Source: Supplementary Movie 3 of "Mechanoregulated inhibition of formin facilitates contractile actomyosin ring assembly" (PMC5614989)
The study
The authors rebuild, from purified proteins on a coverslip, a proposed mechanism for assembling the fission yeast contractile ring. The formin Cdc12 makes actin filaments and the type-II myosin Myo2, coated on 1 µm beads, can bind them. They test how formin and myosin affect each other.

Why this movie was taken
It is the test with inactivated myosin. Myo2 was treated with N-ethylmaleimide (NEM), so it can bind actin but cannot pull. There are no cells. Two-colour TIRF microscopy, one panel: actin is green (a fraction of the monomers is labelled; profilin is present); SNAP549-labelled Cdc12 is red, and the beads autofluoresce. Cdc12 is fixed to the coverslip by its FH1 domain. Yellow circle: the followed formin, which holds the filament's barbed end, where subunits are added. White circle: the NEM-Myo2 bead. Yellow arrowhead: the filament's pointed end. Frames are 5 s apart; the clock (min:s) runs from 00:00 to 16:45. Frame size in µm is not given.

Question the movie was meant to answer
How do the formin-bound filament and its growth behave in the presence of a bead carrying myosin that cannot pull?

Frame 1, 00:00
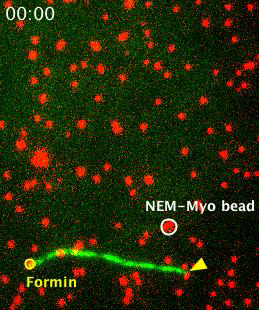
The formin Cdc12, fixed to the glass by its FH1 domain, holds the barbed end of an actin filament whose far, pointed end is free. A formin's paired FH2 domains normally encircle the barbed end and step along as subunits join, while FH1 recruits profilin-actin. Because this formin cannot move, each new subunit inserted there should push the older filament outward, so growth should appear as extra length emerging from the formin.

In dividing fission yeast, formin in one cortical node is thought to grow filaments that Myo2 in neighbouring nodes captures and pulls, drawing the nodes into a ring. Here the bead stands in for a myosin node, but NEM leaves its Myo2 able to bind actin without pulling. The test therefore separates the effect of attachment from that of motor force on the filament and on formin.

At the start, the filament is already long and runs in a gentle curve from the followed formin, with slack rather than a taut line. It passes the bead with a clear gap, so Myo2 has not visibly captured it. Most other Cdc12 spots carry no visible filament; they may be inactive or simply not have nucleated one. A single frame cannot show whether this filament is growing.

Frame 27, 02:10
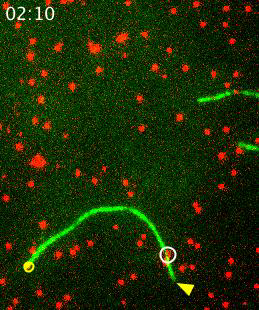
NEM-Myo2 has captured the filament and now clamps it without pulling. The bead joined the filament's side, short of the pointed end, between 00:25 and 00:30, and since about 00:45 it has stayed in nearly the same place. The actin beyond the bead keeps about the same length while swinging around it, so the filament pivots there but neither slides through nor is walked along. An active Myo2 would move toward the barbed end, lengthening that tail and drawing the filament tight.

Cdc12 meanwhile keeps elongating the filament. The formin-to-bead stretch is over a fifth longer than at capture, although its two ends are no farther apart. New subunits inserted at the fixed formin probably have nowhere to go, so the filament buckles into a widening arch. Bending alone would be weak evidence, since the filament also undulated while free; the added length between two fixed points is stronger.

Other filaments reach in from beyond the edge of the field, with no origin in view, so they do not show whether other Cdc12 spots here are assembling actin.

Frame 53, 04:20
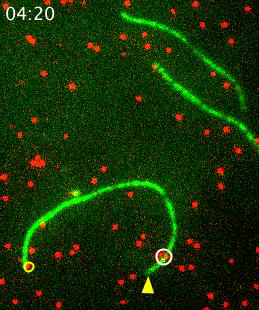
Cdc12 keeps adding actin at the anchored barbed end, and NEM-Myo2 still holds the filament without pulling it. The formin-to-bead stretch gains nearly two-fifths in length while the bead stays almost in place, so the extra actin bows out into a larger arch. Elongation is steady across the interval and somewhat faster than just after capture, giving no sign that attachment slows it. With the filament this slack, the formin probably feels little tension, so binding alone has not stopped elongation here.

The tail beyond the bead stays about as long but swings from pointing away from the formin to pointing back toward it. New length is therefore accumulating between formin and bead rather than slipping through the myosin attachment, which seems to act as a swivel. The filament also leaves the formin at a steeper angle, probably because the FH1 tether lets the barbed end reorient.

The other filaments sweep farther in from outside the field and cross one another without joining the captured one.

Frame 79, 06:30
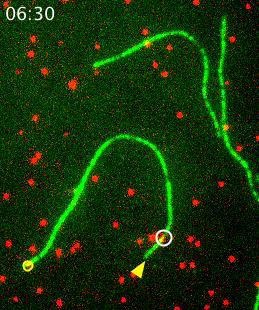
The NEM-Myo2 bead comes loose from its fixed place on the glass while keeping its grip on the filament, and Cdc12 goes on inserting subunits at the fixed barbed end. Until 05:10 the bead had barely moved. Between 05:10 and 05:15 it jumps by about its marker's width away from the crown of the arch, returns by 05:30 and then wanders, ending about a marker's width nearer the crown. This is not motor walking: the tail beyond the bead stays the same length, and the bead ends no closer to the formin. Its surface contact has probably given way, so thermal motion and the bent filament can now move it. The tail swings to the opposite side and back, again consistent with a swivelling attachment.

The formin-to-bead stretch lengthens by about 16% and the slack rises into a taller, steeper arch. That is little more than half the length added over the previous equal interval. Elongation may truly vary, or part of the slack may lie tilted out of the imaged plane; attachment itself did not change.

The filament's exit angle at Cdc12 drops and then varies, so the steeper angle noted earlier was a fluctuation, as a flexible tether would probably allow.

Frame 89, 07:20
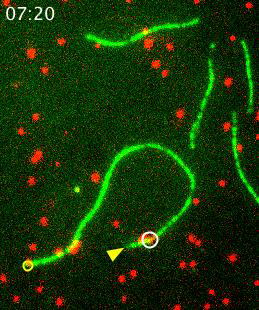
Cdc12 is still feeding actin into a slack filament that NEM-Myo2 holds. The formin-to-bead stretch gains nearly a tenth in length, and the arch rounds over beyond the bead, approaching a loop. The bead drifts nearer the formin, mostly before 06:40, which alone could mimic pulling. But the tail does not lengthen and the filament does not straighten, so this is probably again movement of a bead no longer fixed to the glass. The tail looks short at 06:55 but is back by 07:00; its end probably tilted briefly out of the thin TIRF layer rather than depolymerizing.

Away from the bead, two other filaments appear to break, one at its bend by 07:00 and the other by 07:10, and their pieces then move apart. Light damage or bending stress may be responsible; NEM-Myo2 is not visibly involved. The captured filament stays continuous despite its curvature, so slack growth has not yet strained it to breaking.

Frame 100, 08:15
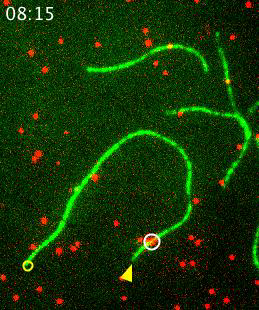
NEM-Myo2 keeps its grip while Cdc12 keeps elongating the filament. The SNAP549 signal of the followed formin disappears in one step between 07:20 and 07:25, yet the barbed end stays anchored at the same place and the formin-to-bead stretch still gains about 5%, a pace like that of earlier intervals. Bleaching of the dye therefore explains the loss better than departure of Cdc12. The bead barely moves overall and the tail ends at its earlier length, so there is still no sign of pulling. The tail looks short at 08:05 but recovers by 08:10, more like a tip tilting out of the TIRF layer than lasting slippage or disassembly.

The filament also changes shape. Between 07:55 and 08:05 the barbed-end segment swings up from a shallow to a steep angle, and the S-bend near Cdc12 opens into a smoother arch. Bending relaxation and thermal motion probably drive this, with the FH1 tether acting as a flexible joint. The segment also leaves other Cdc12 spots it lay over, so they do not hold its side firmly.

Two neighbouring filaments repeatedly cross, separate and overlap again, which does not show stable bundling.

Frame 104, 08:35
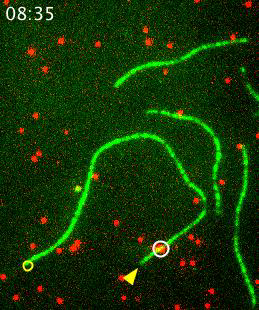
NEM-Myo2 still grips the filament without pulling, and the tail beyond the bead is what shows it. Between 08:15 and 08:25 the bead shifts by nearly its marker's width and then settles slightly farther from Cdc12. That displacement alone cannot exclude traction, because the filament leaves the bead away from the formin before turning back, so an active myosin walking toward the barbed end could also move off at first. Walking would lengthen the tail, however, and it swings but ends at its earlier length, so the attachment has not lastingly slid. A loose bead jostled by thermal motion or nudged by the bent filament explains this better.

The formin-to-bead stretch traces about 4% longer, so insertion at Cdc12 continues, although 20 s is too short for a good rate. Its slack mainly redistributes: the rounded side near the bead becomes a sharper bend as it sweeps past a Cdc12 spot, which does not hold it. The filament remains continuous through that bend.

The neighbouring filaments that overlapped at 08:15 have separated, strengthening the case against stable bundling.

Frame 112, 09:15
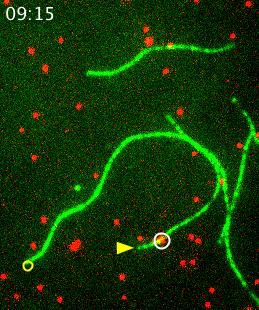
The captured filament, still held by NEM-Myo2, now meets a free neighbour, and the contact looks passive. The neighbour is clear of the arch at 08:40, touches its crown by 08:45 and lies along part of its bead side by 08:55, with its own end projecting. It bows away along the middle by 09:10 and lies against it again at 09:15. The apparent fork is therefore two filaments crossing rather than a branch. Thermal motion within a thin layer near the glass probably brings them together, and there is no stable zippering.

The sharp bend of 08:35 relaxes into a smooth curve within 5 s without breaking, so it was elastic bending. A new S-bend forms near Cdc12 between 09:10 and 09:15, showing that slack redistributes quickly.

The formin-to-bead stretch traces about 5% longer, so Cdc12 is still inserting subunits at much the earlier pace. The bead jostles back and forth by roughly half its marker's width and the tail swings without lengthening, so there is still no sign of pulling or lasting slippage.

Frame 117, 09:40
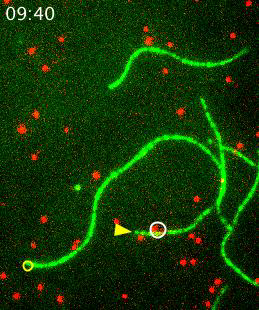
NEM-Myo2 still holds the filament passively while Cdc12 anchors its barbed end, and the main change is where the slack lies. The formin-to-bead stretch traces about 4% longer, so insertion has not stopped, although 25 s is too short for a reliable rate. The segment leaving Cdc12 swings from steep to nearly flat, and by 09:40 it bows the opposite way. This is probably thermal bending about the flexible FH1 tether.

The bead drifts into the arch by roughly two-thirds of its marker's width, mostly after 09:25. It ends about as far from Cdc12 as before, and the tail has not lengthened, so this is again a loosely held bead moving with its filament rather than traction.

The free neighbour separates clearly from the arch at 09:25 and overlaps it again from 09:30, strengthening the case for reversible contact. By 09:40 the captured filament is dim and sharply bent where it leaves that overlap. Brief tilting out of the TIRF layer is likely, but a break there cannot yet be excluded.

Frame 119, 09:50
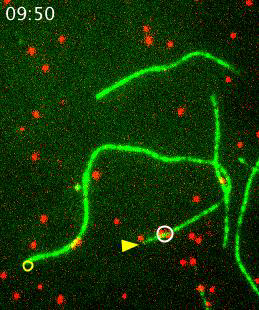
The NEM-Myo2 bead stays on the filament without reeling it in, while the slack shifts again: the broad arch flattens into a shoulder nearer Cdc12, probably by thermal bending. The bead jumps most of its marker's width away from the formin by 09:45, then comes about halfway back. Its tail keeps its length, so a loosely held bead still fits better than pulling or slippage.

The overlap with the free neighbour opens into a small eye by 09:50, resolving two strands there and further weakening the case for tight zippering. The captured filament seems to make a tight turn at this crossing. Its bead-side part still meets the turn, which favours continuity, although a dim gap means a break is not fully excluded.

The visible formin-to-bead contour traces about 1% shorter, within the uncertainty of following it through the overlap. Some length may lie hidden there or out of the TIRF layer, so these 10 s do not test elongation by Cdc12. The straight bead-side segment does not show traction either, since the rest remains slack.

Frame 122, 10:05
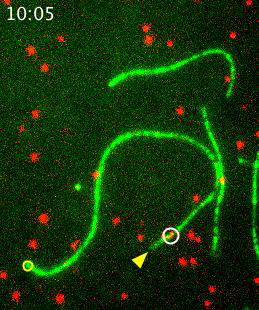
The captured filament is still one continuous actin polymer linking Cdc12 to the NEM-Myo2 bead. At 10:00 it separates from its free neighbour enough to trace through its turn to the bead, so the break I left open at 09:40 and 09:50 did not happen. The neighbour's overlap opens wider by 09:55, shrinks to a short contact by 10:00 and lengthens again by 10:05, as expected for passive encounters without a crosslinker.

The shoulder near Cdc12 springs into a rounded arch between 09:55 and 10:00, while the barbed-end segment swings until it dips below the formin before rising. Stored slack is probably relaxing elastically around the FH1 tether, helped by thermal motion.

Meanwhile the bead moves about a third of its marker's width away from Cdc12, and the tail swivels without lengthening, so again nothing suggests traction. The formin-to-bead contour traces about 3% longer, which probably combines new insertion with length that was hidden in the overlap; 15 s is too short to separate them.

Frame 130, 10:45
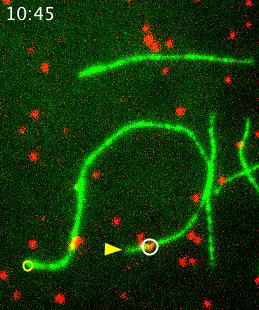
NEM-Myo2 still holds the filament without reeling it in, although its bead drifts by more than its marker's width and ends about 15% closer to Cdc12. That approach does not indicate traction. The bead moves pointed-end first, away from the filament's turn, whereas an active myosin would walk back along the filament toward its barbed end. The tail beyond it keeps its length, and the arch stays slack. Insertion at Cdc12 and elastic unbending probably push the loosely held bead along.

The formin-to-bead stretch traces about 5–6% longer, compatible with continued elongation but not much above tracing error.

Slack keeps redistributing near Cdc12. The arch meets a small actin speck and kinks there at 10:20–10:25, then swings clear by 10:30, so any sticking was brief. The free neighbour also separates from the arch at 10:30 and overlaps it again by 10:40, again reversible. Another unattached filament loses its hooked end and nearly straightens, showing how readily bent actin relaxes without a motor.

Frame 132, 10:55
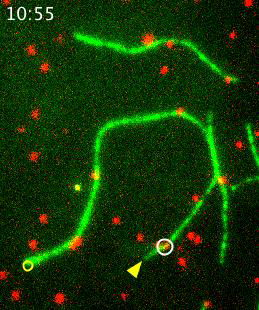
NEM-Myo2 keeps its fixed grip while its bead swings back, so the previous approach toward Cdc12 was probably reversible wandering rather than the sustained push by growth I suggested. The bead retreats by nearly its marker's width, and most of the lost distance returns. This move is toward the filament's turn, the way an active myosin would walk, but walking would lengthen the tail. The tail only swivels and ends about as long, so bead and filament probably move together. The straightened bead-side segment does not show traction while the arch stays slack.

Near Cdc12, the hook opens by 10:50 and the filament leaves the formin at a rising angle. The arch then squares off, with a tight corner by 10:55. A filament without a bead bends from a gentle arc into an S in the same time, so thermal motion can explain such reshaping. The contour traces only 2–3% longer, too little to test elongation.

The neighbour's overlap shifts toward the crown, suggesting a sliding passive contact rather than a crosslink.

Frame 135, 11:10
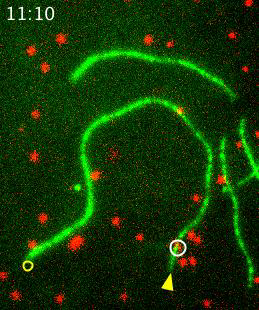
NEM-Myo2 keeps its hold without pulling, and the slack filament relaxes between bead and formin. The tight corner of 10:55 opens into a rounded crown within 5 s, and a new S-bend then forms on the Cdc12 side. A free filament above also wavers between S-bend and arc, so thermal bending is enough to explain this. The bead edges toward Cdc12, then away, ending about two-thirds of its marker's width farther off. Its tail swivels but keeps its length, again arguing against walking or lasting slippage.

The free neighbour comes off the arch by 11:00 and is clear of it at 11:10, so even the long overlap of 10:55 was not a lasting crosslink. The captured filament now traces cleanly from formin to bead, only about 2% longer than before: compatible with insertion at Cdc12, but too little to test it.

The crown stays over one other Cdc12 spot throughout while the filament leaves two more. Weak side-binding or chance overlap could explain this; it does not visibly stop the reshaping.

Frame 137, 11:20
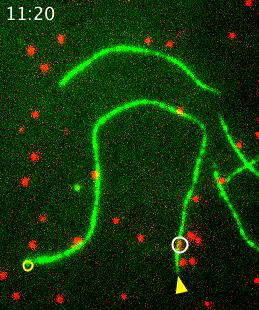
Cdc12 still anchors a slack filament that NEM-Myo2 holds without pulling, and the stored bend is moving from the formin side to the bead side. The S-bend near Cdc12 persists at 11:15, then opens into one smooth curve by 11:20 as the barbed-end segment swings from steep to nearly flat. Meanwhile the crown rounds, then folds into a tight corner on the bead side. Thermal bending about the FH1 tether and the swivelling myosin attachment probably explains this.

The bead moves about half its marker's width toward Cdc12, then returns. The tail swivels with little change in length, and the straighter bead-side segment ends in a corner with slack beyond, so neither indicates traction. The contour length is unchanged within tracing error, too short a test of insertion.

The crown remains over the same Cdc12 spot, and the new corner forms just bead-side of it. Weak side-binding becomes somewhat more plausible there, but elsewhere the filament sweeps on and off other spots freely.

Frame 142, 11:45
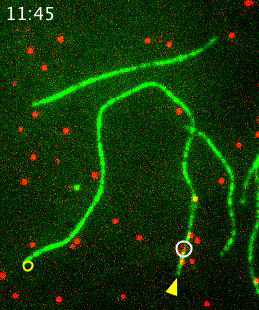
NEM-Myo2 still holds the filament without loading it, and slack now reaches almost to the bead. The bead-side segment, fairly straight at 11:20, is wavy by 11:35 and stays so, as expected if nothing is reeling it in. The bead jostles by less than its marker's width and ends slightly farther from Cdc12, with the tail swivelled but no longer.

Near Cdc12, an S-bend appears at 11:30 and smooths within 5 s, while the bead-side corner opens and another sharpens on the formin side. The unattached filament above goes from a hump to nearly straight, so thermal bending can explain this. The formin-to-bead stretch traces about 4–5% longer, compatible with insertion but near tracing error.

The arch leaves the crown Cdc12 spot by 11:30 and only brushes it afterwards, weakening the side-binding I favoured. A free filament's end crosses the bead-side segment from 11:25. Its protruding stub rules against a branch, and the crossing shifts toward the crown, so this contact is probably passive.

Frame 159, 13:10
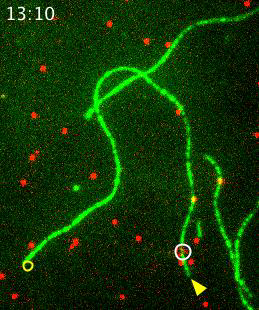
Cdc12 keeps inserting subunits at the anchored barbed end while NEM-Myo2 holds the filament without pulling, and this longer interval makes the growth easier to see. The formin-to-bead stretch traces roughly 9–10% longer, although Cdc12 and bead end about as far apart as before. The bead swings out by most of its marker's width by 12:00 and later returns, and the tail swings out to the side at 12:15 and back, with about the same length at the end. The new actin therefore probably lies in the arch, which bows inward on the formin side. The bead-side segment also bends, then straightens by 12:55 while the rest stays slack, so it is not under traction.

By 12:00 the filament crossing near the bead has come away, confirming a passive contact. The upper free filament touches the crown at 11:55, leaves it, and lies along it from 12:20 to 12:40, but an eye opens between them by 12:45, again without lasting bundling. A short actin fragment enters near the tail at 12:05, lies against the tail at 12:15 and then wanders beside the bead; it is separate from the tail, and its origin is unclear.

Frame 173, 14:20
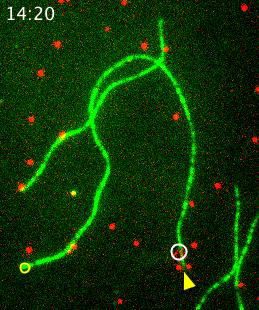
Cdc12 keeps adding actin at its anchored barbed end while NEM-Myo2 holds the filament without pulling. The formin-to-bead stretch traces about 5% longer, close to the pace of earlier intervals, and the two ends are no farther apart. The bead wanders by most of its marker's width and returns. The tail swings toward Cdc12 at 13:55 and back by 14:10 at full length; it looks somewhat shorter at 14:20, so a brief tilt out of the TIRF layer is likelier than slippage, though one frame cannot decide.

The upper free filament slides lengthwise across the arch. Its leading end advances well past the formin-side flank while its trailing end follows into view, so this is movement of the whole filament rather than growth of one end. Their long overlap at 13:35 reopens by 13:45, so the two filaments move past each other without locking. Diffusion along its own axis, perhaps with weak flow, would explain this without a motor.

The fragment beside the bead is gone by 13:20, so NEM-Myo2 had not stably captured it.

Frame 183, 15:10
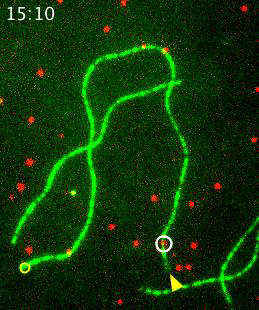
Cdc12 and NEM-Myo2 still hold a slack filament at its two attachments, with no sign of traction. The bead moves nearly its marker's width and ends about a tenth closer to the formin, mostly between 14:55 and 15:00. The filament, however, becomes wavier on the bead side instead of straightening, and the tail gains no lasting length. It was back to its usual length by 14:30, so its shortness at 14:20 was probably a brief tilt, not slippage. The formin-to-bead stretch traces about 5% longer, so insertion at Cdc12 continues at much the earlier pace.

The upper free filament keeps sliding toward the followed formin. Its leading end passes the Cdc12 spot it overlapped at 14:20, so that formin did not hold it. Its trailing end slips along the arch and crosses the bead side as a short stub by 15:10, arguing again against branching or locking.

The bead-side segment bends at another Cdc12 spot at 14:55–15:00. By 15:10 the bend has moved and the spot is no longer visible, so weak side-binding remains only a guess.

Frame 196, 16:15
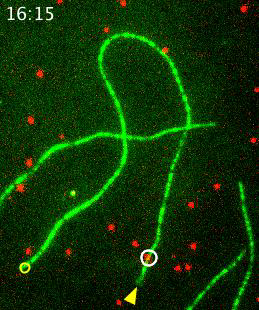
Cdc12 keeps inserting actin while NEM-Myo2 holds the filament without reeling it in. The formin-to-bead stretch traces about 5% longer, matching earlier intervals, although bead and formin end roughly a tenth closer. That approach comes mostly between 15:40 and 15:55 and does not indicate traction: the bead moves mainly sideways, across the local filament, and its tail swings over without lasting lengthening.

The slack gathers into a taller, narrower loop after 15:55. The barbed-end segment stays shallow until 16:05, then swings steep by 16:15 as an S-bend forms, probably thermal bending about the FH1 tether. It thereby leaves a nearby Cdc12 spot. The crown also slips off its own spot and returns, so any side-binding is weak at most.

The free filament shifts back and forth across the arch. Its leading end passes out of the field by 15:30, is back in view at 15:45, 15:50 and 16:00, and is out again from 16:05. Its other end detaches from the bead side, touches it, detaches and finally crosses it, which fits passive encounters rather than crosslinking.

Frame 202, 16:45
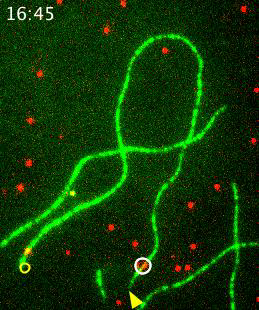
Sixteen minutes after capture, NEM-Myo2 still holds the filament without pulling, and Cdc12 is still inserting actin. The formin-to-bead stretch gains about 3% in these 30 s, much the pace of earlier intervals. It is now nearly four times its length at capture, with bead and formin no farther apart. Attachment alone therefore has not visibly stopped elongation; slowing relative to a bead-free Cdc12 filament cannot be judged here.

The bead shifts by over half its marker's width, mostly by 16:30, and pointed-end first, opposite to an active myosin's walk. Its tail keeps its length while the bead-side segment becomes wavy, so the filament is slack there too.

The loop squares off, then rounds into an upright oval, leaving the crown Cdc12 spot by 16:35. The barbed-end segment crosses another spot on and off, so side-binding is again weak at most.

The free filament still crosses both flanks, but its stub beyond the bead side roughly doubles. It has probably slid partly back, which favours diffusion over the weak flow I suggested.

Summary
Cdc12, fixed by FH1, holds the filament's barbed end and inserts subunits there. NEM-Myo2 holds the filament's side near its free pointed end. The bead captured the filament between 00:25 and 00:30 and kept it to 16:45. New actin accumulated between these two attachments, making a broad arch by 08:15 and a tall loop by 16:45. The formin-to-bead stretch grew to nearly four times its length at capture, by about 18% of that length per minute on average. Interval rates ranged from about 12% to 22%, without sustained slowing; the last 2.5 minutes ran at about 19%. The bead stayed fixed until 05:10, then came loose from the glass and wandered with the filament, at most about a fifth farther from Cdc12 than at capture and finally about a sixth closer. The tail swivelled without lasting lengthening, so neither walking nor sustained slippage occurred. Thermal bending probably reshaped the slack. Free filaments touched and left the arch without bundling. Two neighbours broke near 07:00–07:10; the captured filament stayed continuous.

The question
A filament bound by myosin that cannot pull keeps growing from Cdc12 and buckles instead of straightening, best seen by comparing 08:15, 10:05, 11:45 and 16:45 with the nearly straight filament at 00:00. The movie answers clearly, for this one filament, that attachment neither stops elongation nor tightens the filament. The companion movie with active Myo2 (Supplementary Movie 2) shows the contrast: there the captured bead travels up to the formin within about two minutes while the tail beyond it lengthens severalfold. It answers only partly whether attachment alters growth rate: the pre-capture period is too short. An unattached filament above also lengthened from 07:15 to 12:00, at about two-thirds of the captured filament's rate, but whether a formin sat on its barbed end is unknown. This movie alone cannot show what pulling does to Cdc12.

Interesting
First, the filament forms no visible supercoil despite long growth between two attachments; the crossings at 16:45 involve a free filament. Formins are expected to rotate relative to the filament as they elongate it, and twist should build up if that rotation is blocked (PMC5698482), so twist may escape at Cdc12 or the bead. The absence is fairly clear, the explanation a guess. Polarized fluorescence or a rotation marker could test it.

Second, actin near Cdc12 is about 1.3 to 1.7 times brighter than actin toward the bead at 10:05 and 16:45, even relative to the local background, and the gradient was weaker at 02:10. Older subunits may have bleached, which would independently mark barbed-end insertion. I am moderately sure, because uneven illumination or height above the glass could contribute. Flat-field correction or a switch of actin colour would test this.

Third, Cdc12 spots fall from over 100 to about 20 during the movie, and the followed formin loses its SNAP549 signal in one step at 07:20–07:25, although the barbed end stays anchored and keeps growing. Bleaching is likelier than loss at that formin; elsewhere, dissociation is possible. Bleaching-step counts at varied illumination would separate these.

